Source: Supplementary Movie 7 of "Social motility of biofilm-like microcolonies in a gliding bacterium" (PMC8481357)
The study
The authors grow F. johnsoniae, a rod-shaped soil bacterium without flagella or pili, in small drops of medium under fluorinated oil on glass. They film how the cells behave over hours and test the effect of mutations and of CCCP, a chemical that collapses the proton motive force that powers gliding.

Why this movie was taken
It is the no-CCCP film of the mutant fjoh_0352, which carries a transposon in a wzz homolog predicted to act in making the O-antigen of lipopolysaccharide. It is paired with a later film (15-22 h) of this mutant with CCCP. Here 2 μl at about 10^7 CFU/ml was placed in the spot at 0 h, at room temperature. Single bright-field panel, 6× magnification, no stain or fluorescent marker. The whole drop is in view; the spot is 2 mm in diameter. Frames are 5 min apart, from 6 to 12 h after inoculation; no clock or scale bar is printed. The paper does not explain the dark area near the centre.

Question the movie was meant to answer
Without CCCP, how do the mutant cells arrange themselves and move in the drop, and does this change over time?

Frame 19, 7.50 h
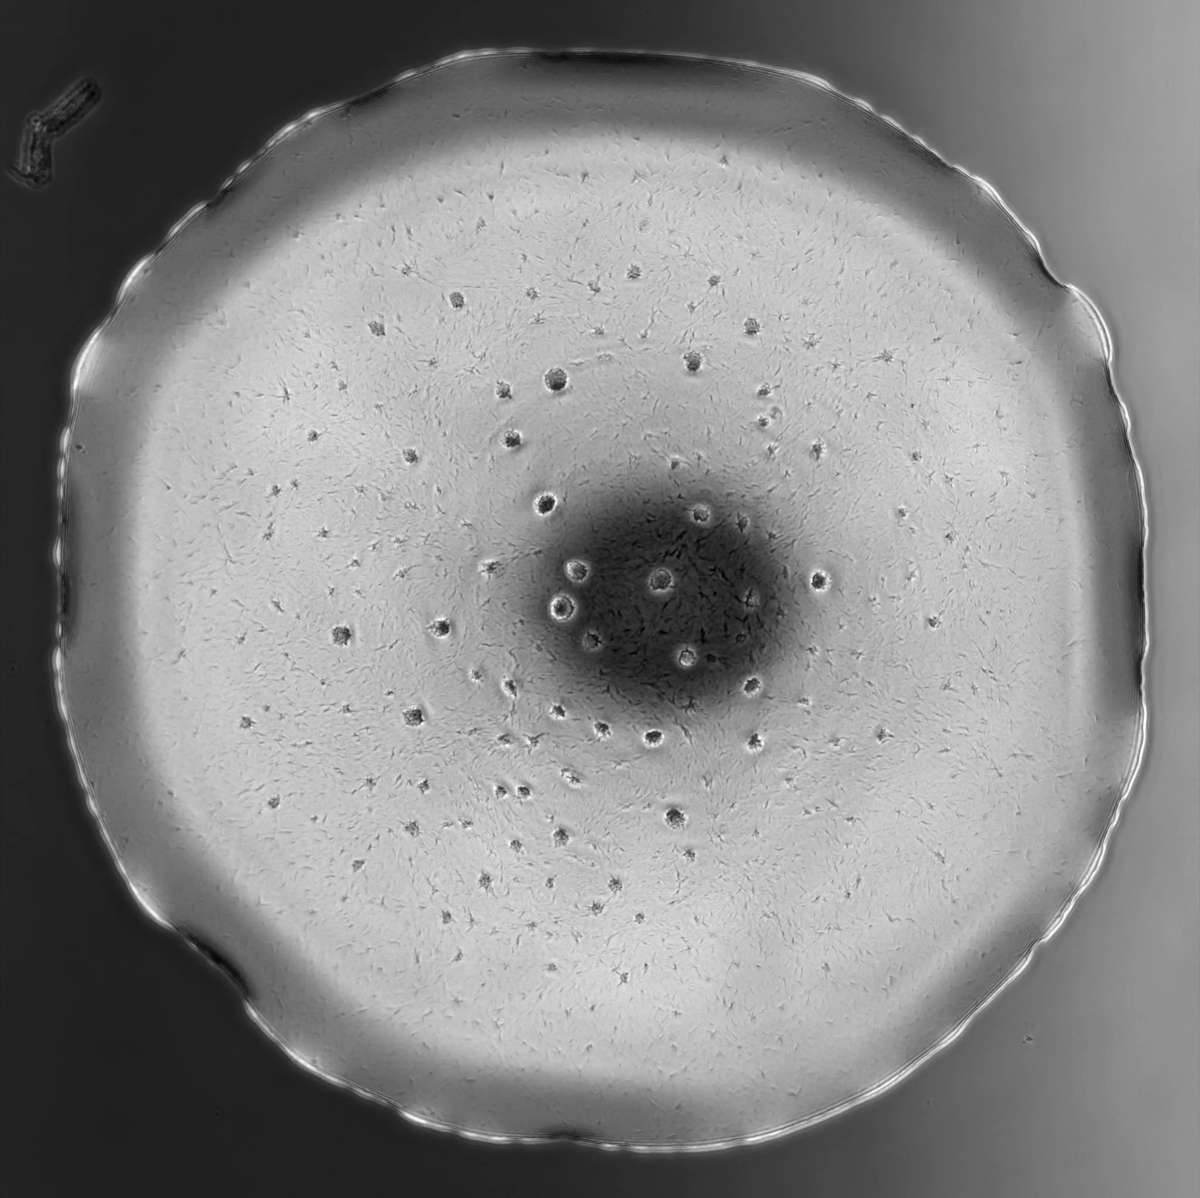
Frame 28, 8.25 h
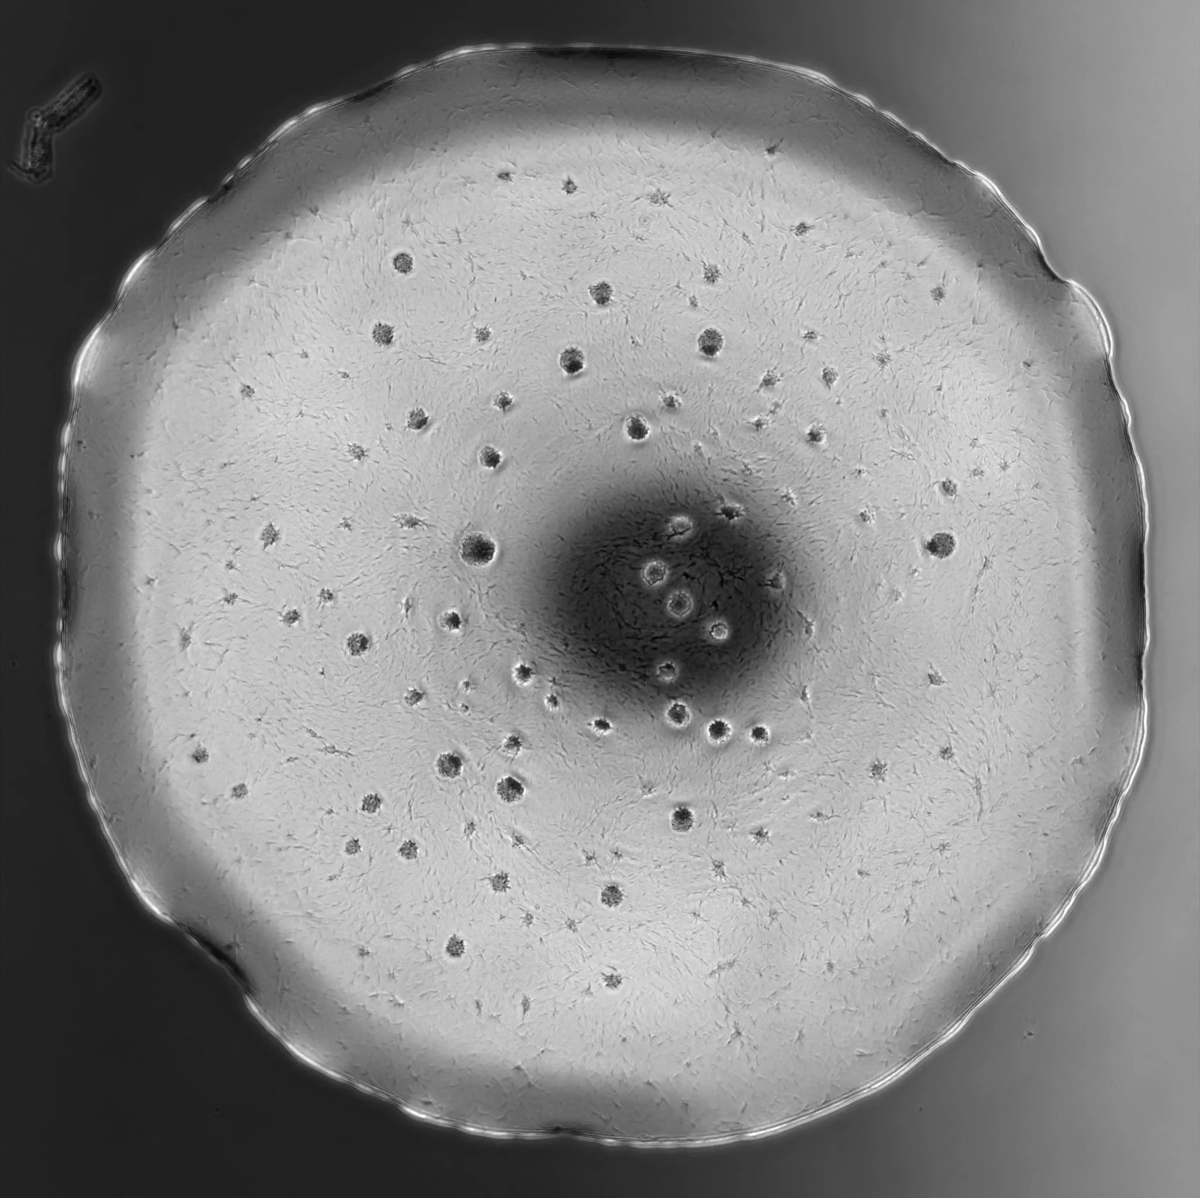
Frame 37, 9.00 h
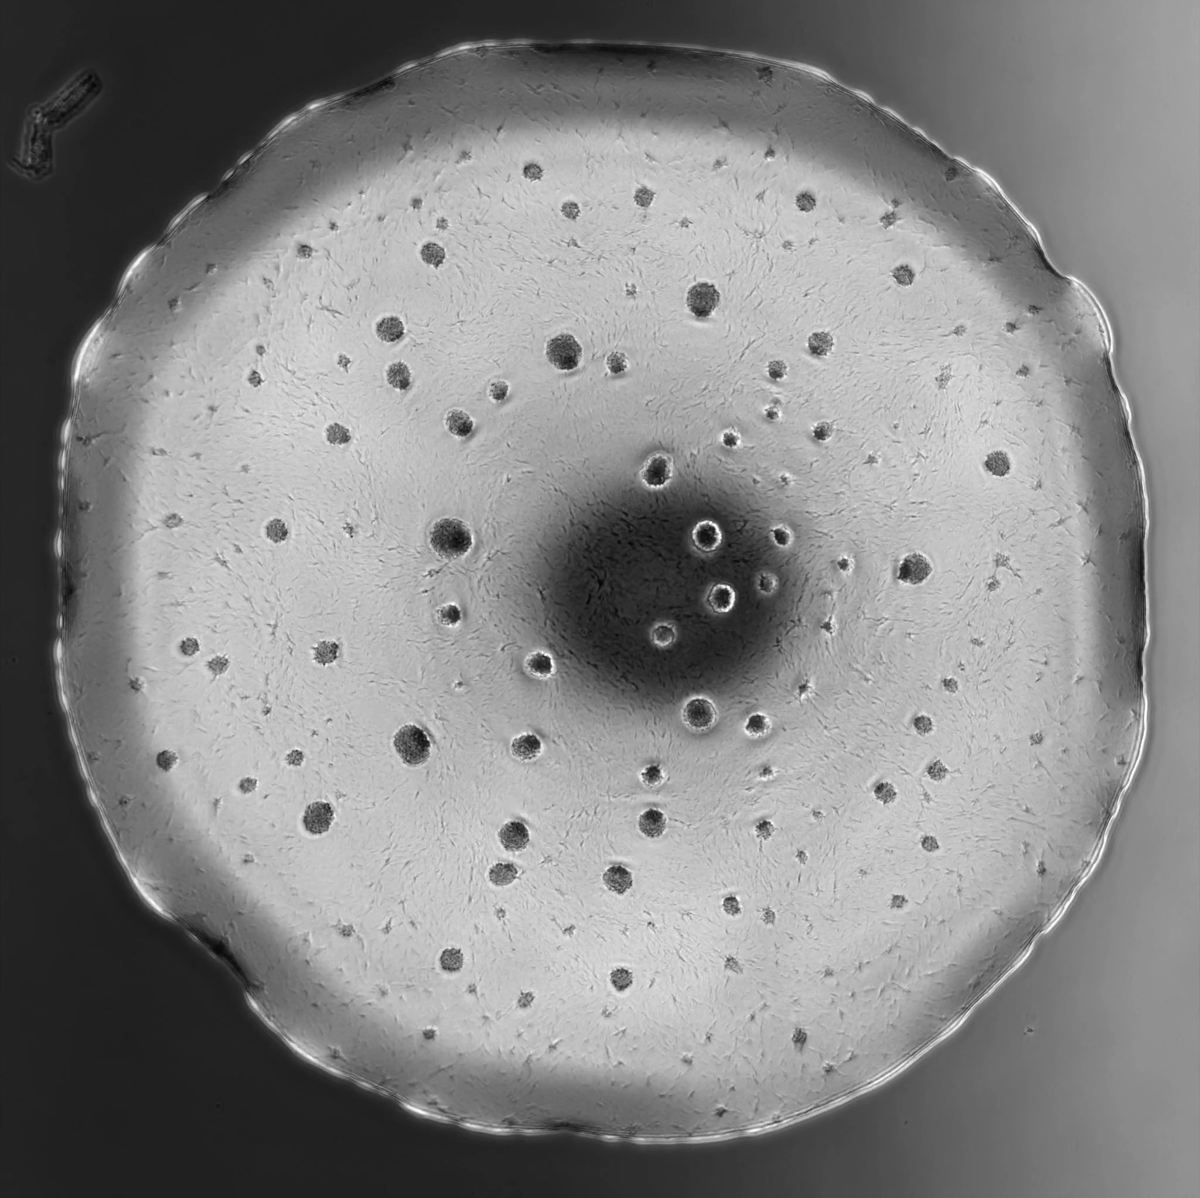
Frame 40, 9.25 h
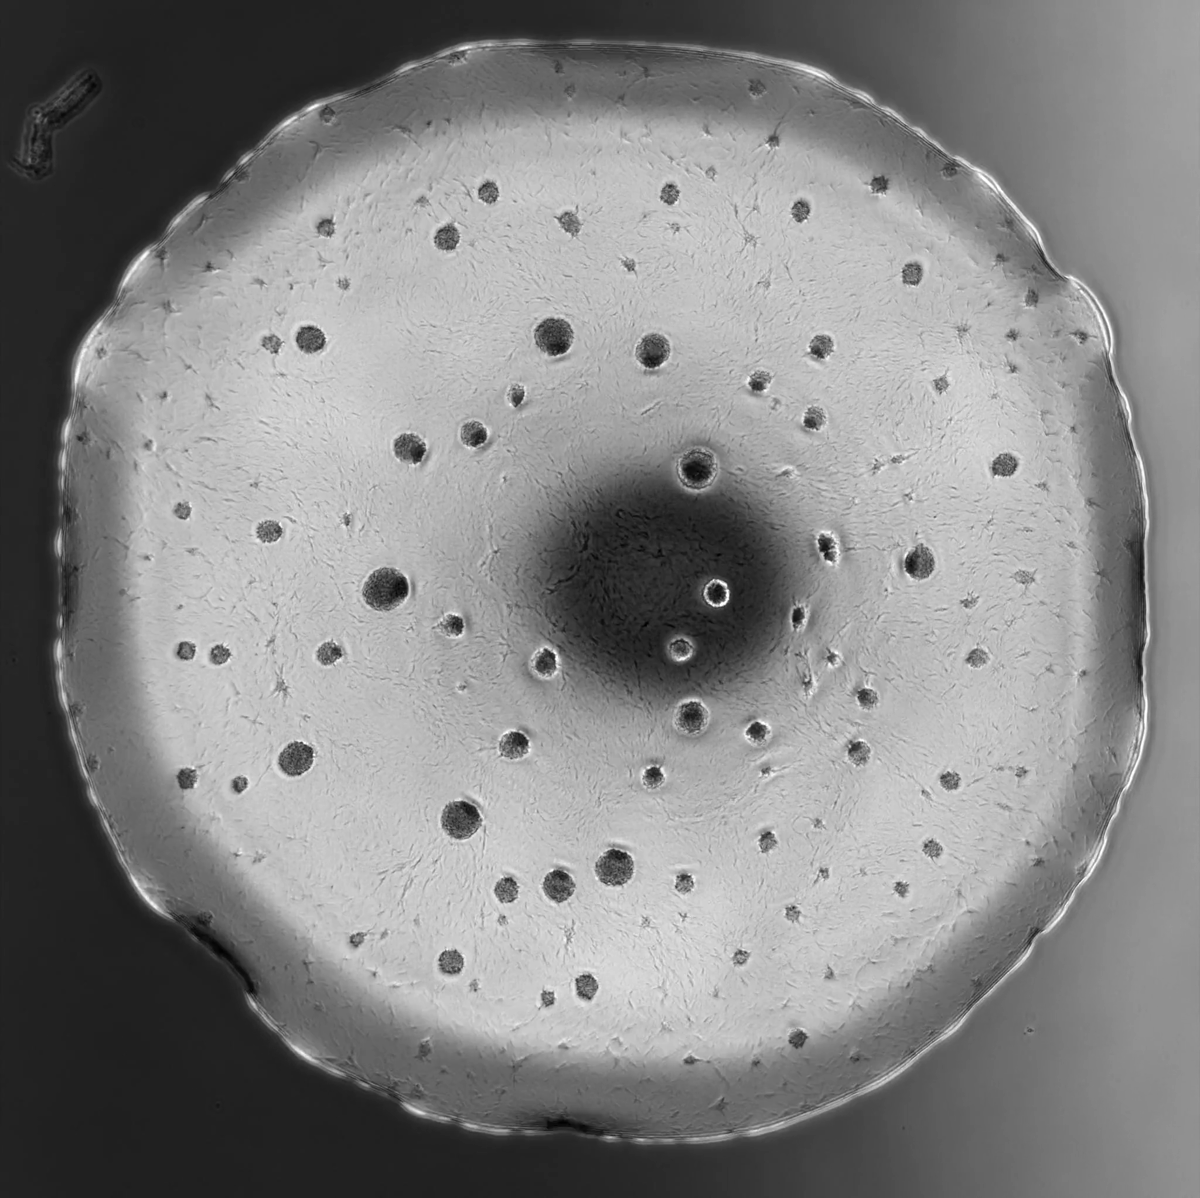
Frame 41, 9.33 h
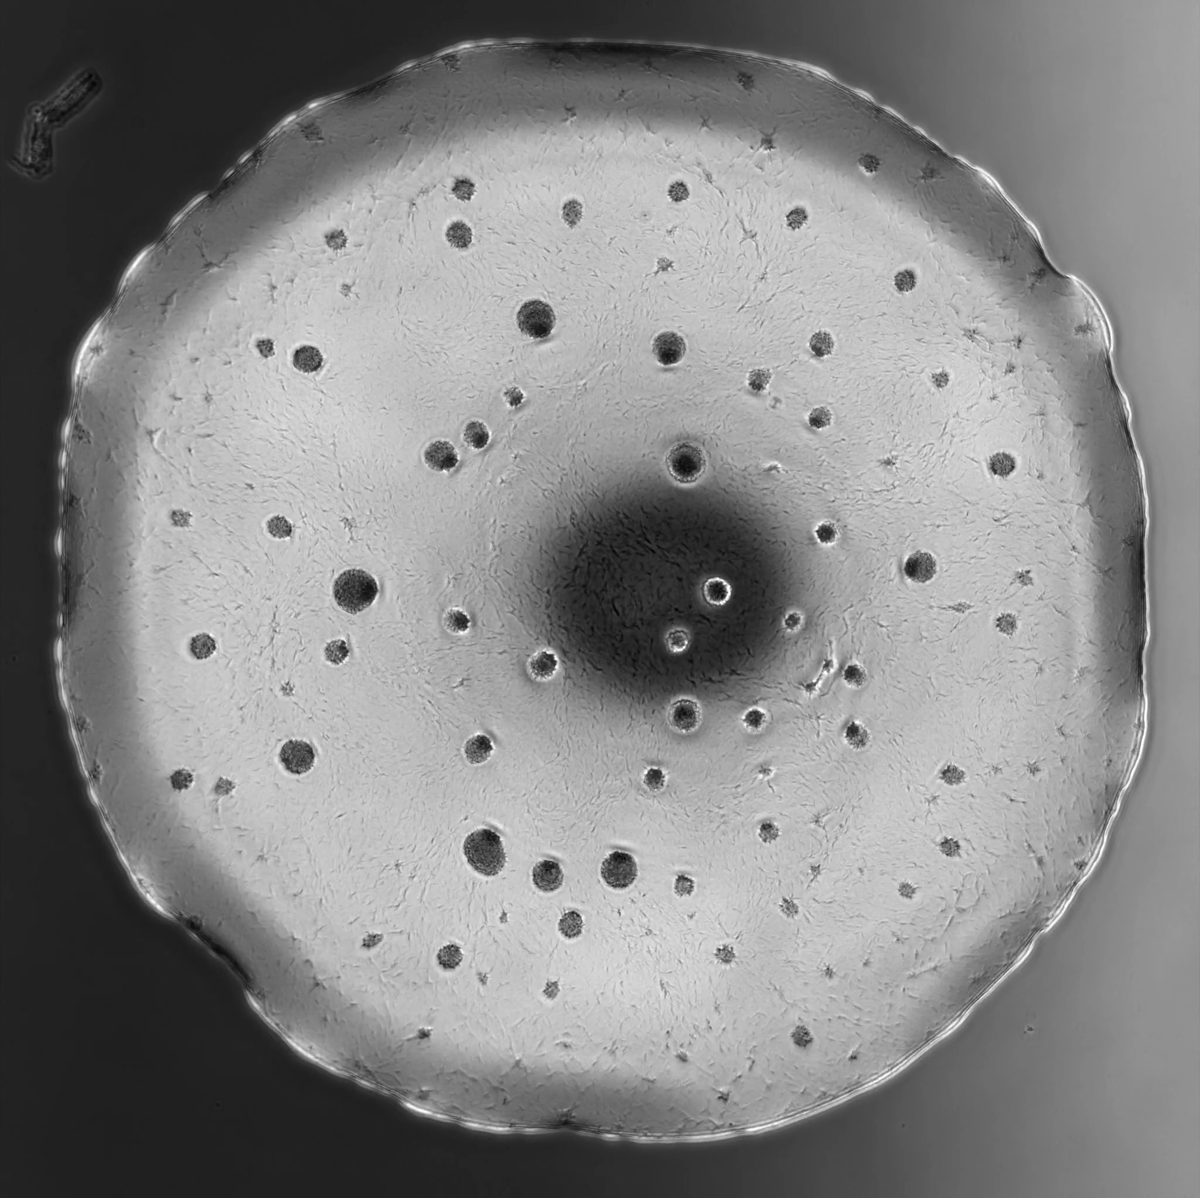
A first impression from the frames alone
Microcolonies coalesce like liquid drops, rounding within one or two frames. Seen: two-lobed bodies become smooth and round in about 5-10 min, and product diameters recorded in the notes fit summed sphere volumes better than flat discs. Division is too slow to explain this. Inference: attached cells slide past one another under an effective surface tension set by adhesion and perhaps by gliding activity. Rounding time against size would give the effective viscosity of a living bacterial ball.

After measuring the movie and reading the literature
Mutant bacterial balls fuse and round within minutes
When two sizeable moving balls of this mutant gliding bacterium fuse, 34 of 38 times the product was round within the first two 5-min frames, with almost no change in estimated volume, whereas only 1 of 38 wild-type fusions rounded that fast; why the strains differ is untested.

Tests that could not be made come first: no film follows cells inside a fusing ball, no age-matched CCCP film exists, and 5 min spacing hides most of the rounding. Liquid-like therefore describes the outline, and no viscosity can be given.

Colonies of the F. johnsoniae fjoh_0352 mutant travel as dark balls and fuse on contact. The first reader said that pairs round up in one or two frames. The pixels agree. The three named mergers run from separate balls through a dumbbell, pear or joined pair to a round body. In the main movie 26 of 27 mergers were round within two fused frames, and 16 of 16 with parents of at least 45 um. In 22 mergers the product held 1.06 times the parents' sphere volume but 0.85 times their area, while unmerged balls grew 3% per frame. That rules out stacking, flat discs and growth. An independent mutant drop gave the same ratios and 18 of 22 fast roundings.

The other films added the most. Wild type fuses too, but slowly: 1 of 7 mergers in Movie 5 and 0 of 31 in Movie 1 were round within two frames, against 34 of 38 in the two mutant drops. Where a two-lobed stage was caught, shape decayed in 1.4-4.9 min in the mutant (6 events) and 6-96 min in wild type, median about 24 in Movie 1. The gap narrows with age: near 14 h some wild-type pairs round in about 20 min. Wild-type patches are looser and angular at first, so compaction or pinning to glass could replace viscosity as the cause. Only two drops per strain were counted.

With CCCP, mutant bodies still fuse, but a fused mass stays lobed to 22 h, an oval stays oval for at least 45 min, and balls become faceted. This suggests that rounding needs the proton motive force, but it is one older drop, read by eye. The paper's remA adhesin mutant is network-like rather than round, which fits a role for adhesins.

The paper reports merging, near-spherical shape, hyper-merging and freezing by CCCP; I found no rounding times, volume check or strain comparison. Persisting EPS cores suggest a fluid shell over stiffer cores. The nearest work opened is on gonococcal colonies, which round by pili in half an hour or more. So a known kind of behaviour appears in a pilus-free glider, with an unreported strain difference as the new part. Filming mergers every few seconds in both strains and the complemented mutant, with CCCP added at contact, would test the cause.

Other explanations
1. Overlay or out-of-focus stacking: predicts no rise over the larger parent's diameter and volume ratio about 0.5 for equal balls; seen 1.06 plus dumbbell and pear intermediates. Excluded for the measured set (<3%).
2. Flat discs spreading together: predicts area ratio about 1; mutant 0.85. Unlikely for mutant (<5%). WT area ratio in the first fused frame is 1.03-1.04, but this is still two-lobed, so it does not decide WT shape.
3. Passive adhesion alone drives rounding: CCCP bodies stay misshapen, against; age, rim and toxicity confound it (25-30%).
4. WT is slow because its patches are flatter, looser or pinned to glass, rather than more viscous: WT bodies look angular at 9-10 h; not separable here (45%). WT mergers late in Movie 1 (about 14 h) relax faster, e.g. 1.94 to 1.13 in about 20 min, so compaction with age may explain part.
5. Base cells crawling on the glass reshape the footprint: can contribute (40%), unlikely sole cause of volume-conserving rounding (10%).
6. Growth: about 3% volume per 5 min, too slow (<1%).

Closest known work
PMC6224386 (opened), nearest: Neisseria gonorrhoeae microcolonies fuse through type IV pili; contact in seconds, bridge in minutes, rounding in half an hour to over an hour, flat two-colour contact zone, mobile shell and slow core. Same: two balls relax through an ellipsoid to a sphere by cell rearrangement. Different here: no pili, gliding rods, balls of tens to >100 um rounding in 5-10 min in the mutant, and a WT-mutant contrast. PMC8481357 (opened): source, merging and PMF, no rounding kinetics. PMC11813099 (opened): says attractive force sets whether gonococcal colonies are liquid or solid. PMC8132470, PMC4565587, PMC10936215: search listing only. Left as new: rounding times, volume conservation and strain difference in a gliding bacterium; no hit in six searches.

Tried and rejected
First segmentation without drift correction gave rim false objects; replaced. A 'tenfold' claim from a few pairs was dropped: with Movie 1 the decay times are spread (WT 6-96 min) and overlap nearly touches the mutant's slowest (4.9 min). With small parents included, one mutant pair (44+35 um) had a fitted time of 176 min and one 7.2 min, and two WT fits were meaningless (-178 and 580 min). WT counts are robust to threshold (0 of 31 or 0 of 28), but WT segmentation used a slightly different threshold and smoothing in Movie 5. CCCP automatic events were mostly tracking breaks (8 found, 6 censored) and are not counted; the oval trace is used only to frame 20 because later matches jumped. Movie 10 not timed. Fisher tests treat events as independent although there are only two drops per strain. A rounding-time-versus-size law or viscosity cannot be measured at 5 min spacing.

